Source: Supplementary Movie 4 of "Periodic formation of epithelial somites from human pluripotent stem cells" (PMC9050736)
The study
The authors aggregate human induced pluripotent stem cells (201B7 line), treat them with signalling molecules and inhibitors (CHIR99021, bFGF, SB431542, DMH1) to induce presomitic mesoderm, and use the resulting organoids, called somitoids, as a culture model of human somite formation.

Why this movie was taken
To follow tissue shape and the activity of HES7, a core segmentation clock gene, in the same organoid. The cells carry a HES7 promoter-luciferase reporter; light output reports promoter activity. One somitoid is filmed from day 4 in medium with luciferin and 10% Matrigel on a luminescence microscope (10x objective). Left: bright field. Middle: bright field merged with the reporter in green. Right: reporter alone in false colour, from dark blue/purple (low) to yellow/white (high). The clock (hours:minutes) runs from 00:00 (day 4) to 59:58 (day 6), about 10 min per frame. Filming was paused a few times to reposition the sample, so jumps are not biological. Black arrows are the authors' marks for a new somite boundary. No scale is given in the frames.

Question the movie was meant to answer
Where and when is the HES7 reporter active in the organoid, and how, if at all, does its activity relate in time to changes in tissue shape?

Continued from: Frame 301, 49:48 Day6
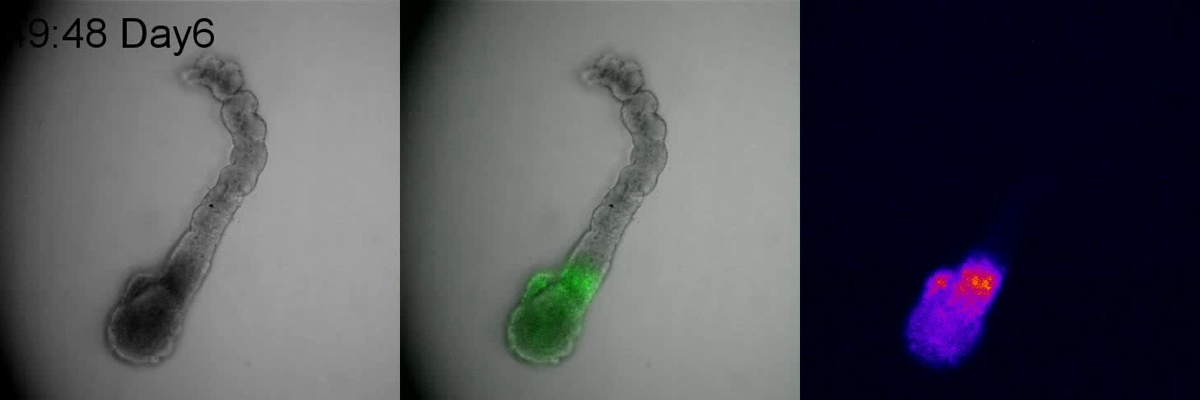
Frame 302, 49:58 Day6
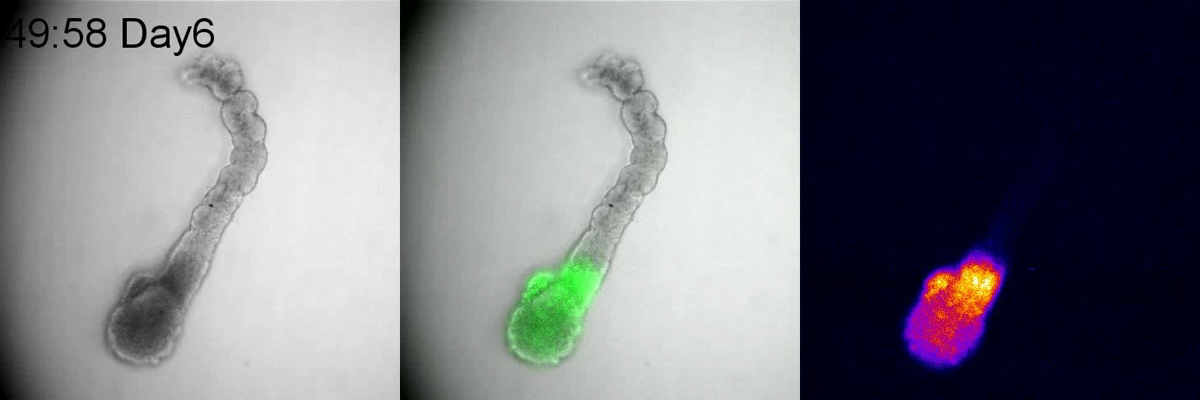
The somitoid's cells are probably still in the rising part of the eleventh HES7 pulse, with no clear change of state in these ten minutes. The reporter brightens throughout the active domain, but the bright-field image brightens again in the same frame, so much of the gain is probably the imaging level still recovering from 49:38; a real rise in transcription may be hidden within it.

The spatial order holds: HES7 promoter activity peaks just behind the arrest front, stays high in the pole's shoulder, and grades down to the pole's far end. Intermediate activity now appears to link the front and shoulder and reach into the mid-pole, which could be the pulse spreading backward or simply the brighter rendering. The haze along the neck strengthens with everything else, so it still cannot separate weak expression from scattered light.

The front and clefts are unchanged, and no ninth boundary is marked. At the recent spacing, one would be due around 50:40.

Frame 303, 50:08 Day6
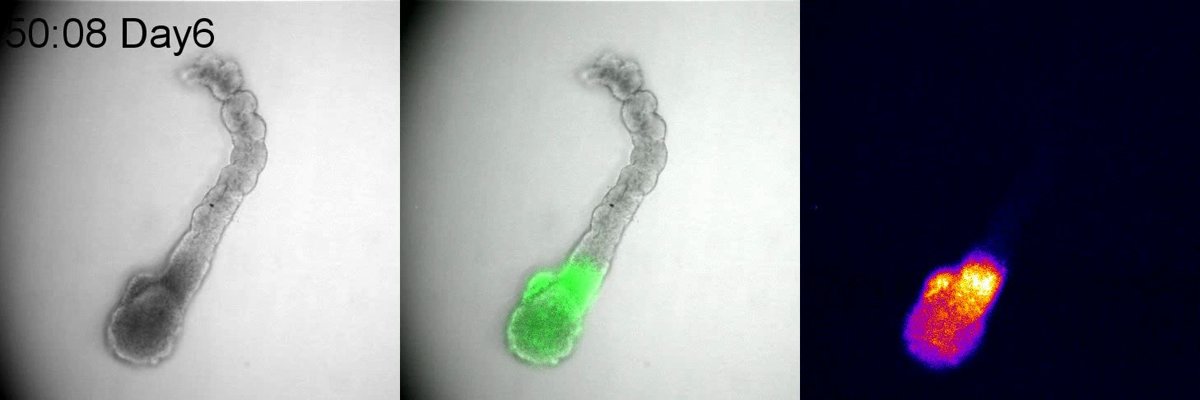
The somitoid's cells are still climbing through the eleventh HES7 pulse, led by those just behind the arrest front. HES7 promoter activity rises modestly there and in the pole's shoulder, where the brightest patches widen and reach saturation, and intermediate activity fills more of the mid-pole. The far end of the pole stays low. The bright-field image is now back at its earlier level, and against 49:18, before the dimming, the neck is clearly brighter while the far pole is unchanged. Part of the rise is therefore real, probably new transcription in cells where HES7 repression has lifted. Ten minutes is still too short to tell a pulse spreading backward from neighbours rising on their own delayed schedules.

The very weak haze ahead of the front follows the neck and fades with distance, which fits either residual expression or scattered light. The front holds its position, the clefts have not visibly deepened, and no ninth boundary is marked, so this rise still precedes any new visible segmentation in this cycle.

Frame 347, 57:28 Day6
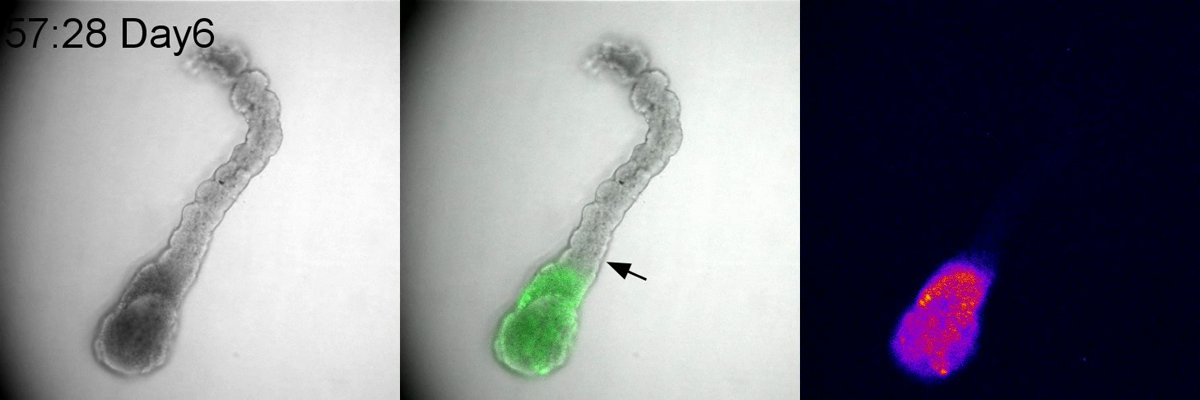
The somitoid's clock completes its eleventh and twelfth HES7 pulses, and boundaries nine and ten are marked, one per pulse. HES7 promoter activity peaks behind the arrest front near 50:30 and is still high when the ninth arrow appears at 51:08; it is low near 53:30. It returns strongly at 54:58-56:18 and is falling when the tenth arrow appears at 56:58. Boundaries thus again appear between high activity and decline, never in a rise. The last boundary interval is 5 h 50 min although the pulses stay about 5 h apart, so the tenth simply comes later in its cycle, about 1 h after the local peak.

The twelfth pulse is concentrated in cells behind the front and in the shoulder, which now form one cap; a curved edge in bright field sets this cap off from the rounded posterior mass. Most of that mass barely pulses, probably because its cells are damped, desynchronised or taking another fate.

The low-HES7 tissue between the older segments and the front lengthens, while the active domain keeps about its length. Cells therefore probably leave the clock as growth or rearrangement replenishes it. Recent segments round up, consistent with continuing epithelialisation, while the newest boundary remains faint.

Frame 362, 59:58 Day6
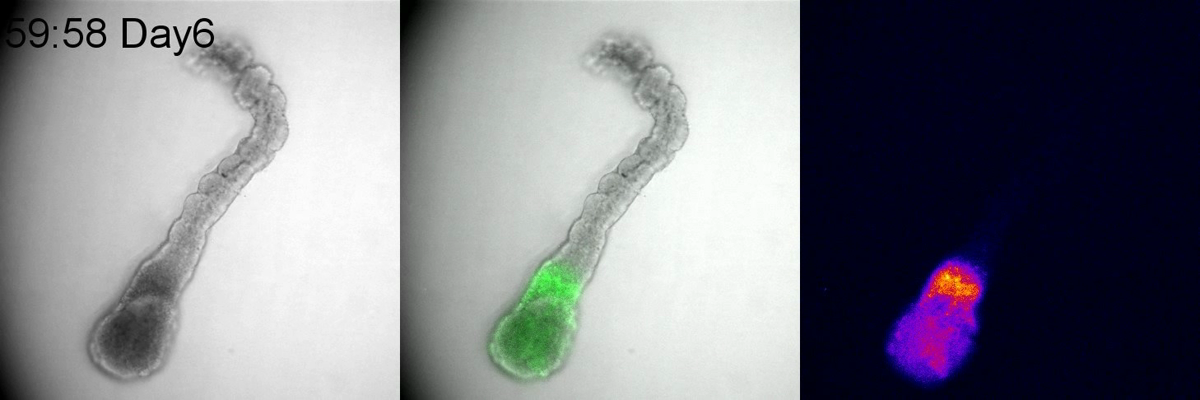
The somitoid's cells finish one HES7 pulse and start the next, now led clearly by the cells just behind the arrest front. HES7 promoter activity bottoms out around 58:20, about 5 h after the low near 53:30, so the clock itself is not slowing. It restarts behind the front by 58:48 and intensifies into a compact band by 59:58, probably as HES7 protein decays and frees the promoter. The rounded posterior mass stays low and almost steady. Its average had also fallen over recent cycles, so lost synchrony alone, which would flatten a steady average, probably does not explain it; its cells may express HES7 less. A cluster on the shoulder's flank stays bright as the front reaches its low, so those cells probably lag the rest of the cap.

This is the thirteenth pulse, and pulses three to twelve match the ten boundaries one to one. No boundary is marked during this rise, as in every earlier cycle. Coupling is well supported, but without perturbing HES7 the movie cannot show that the clock causes segmentation.

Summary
The somitoid's presomitic cells run a roughly 5 h HES7 cycle, probably through delayed self-repression; cells leaving this state then segment. At 00:00 it is a smooth ovoid with strong HES7 promoter activity nearly throughout. By 07:40 activity has swept along the axis in coordinated waves. From about 10:00 the narrow, anterior-like end stays nearly dark; by 17:10 the active domain ends at a sharp arrest front. Ten boundaries are marked, successively more posterior: 13:10, 17:25, 22:15, 26:45, 31:45, 35:55, 40:55, 45:48, 51:08 and 56:58, on average 4 h 50 min apart. Clefts begin faint and deepen over hours as blocks round up, probably by epithelialisation. The active domain keeps about its length while the low-HES7 chain grows, so growth or rearrangement probably replenishes it. By 59:58 a chain of segments trails from a rounded posterior mass, and a thirteenth pulse is rising behind the front.

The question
HES7 is active first throughout the organoid, then only in the unsegmented posterior-like part, ending roughly one segment length behind each forming boundary (00:00, 17:15, 41:28, 59:58). It pulses every 5 h or so, and pulses three to twelve match the ten boundaries one to one. No boundary is marked during a local rise: the first three come about 1.5-2.5 h after the local peak, the other seven within about an hour of it. So the rate is matched and the phase is confined to peak and decline, but not fixed. Intervals range from 4 h 10 min to 5 h 50 min, arrows rest on the authors' judgement, light output lags the promoter, and levels cannot be compared across breaks (17:15, 41:28) or the dimming at 49:38-49:58. Correlation is strong; causation is untested.

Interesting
1. The leading cells change gradually. The broad pole leads the front by about an hour in early waves, by 20-30 min near 25:00-30:00, and not at all by 35:35. From about 38:00 the pulse starts in the neck, then reaches the front's edge and the pole later. Forward travel into the front therefore persists; what changed is that the pole fell behind. Fairly sure of the order, unsure of its cause. Single-cell period measurements in neck and pole would test whether the pole's clock runs slower.

2. The broad pole's rhythm collapses: its swing halves in the tenth pulse (45:38) and nearly vanishes after, while the neck keeps pulsing. Its average falls too, so desynchrony alone is probably not enough; cells may be damped or changing fate, and a curved edge comes to separate this mass from the pulsing cap. Fairly sure of the flattening. Single-cell HES7 imaging, with TBXT/TBX6 staining and Notch inhibition, would distinguish these.

3. The oldest, most anterior segments lose their crisp outline from about 41:00, while younger ones remain rounded. The cells may be loosening, as when somites de-epithelialise into sclerotome, or dying; the tip is also partly defocused. Some other somitoids filmed in the study show ragged end segments too, so defocus alone is less likely. Low confidence. Optical sectioning with N-cadherin, PAX1 and cleaved caspase-3 staining would test this.

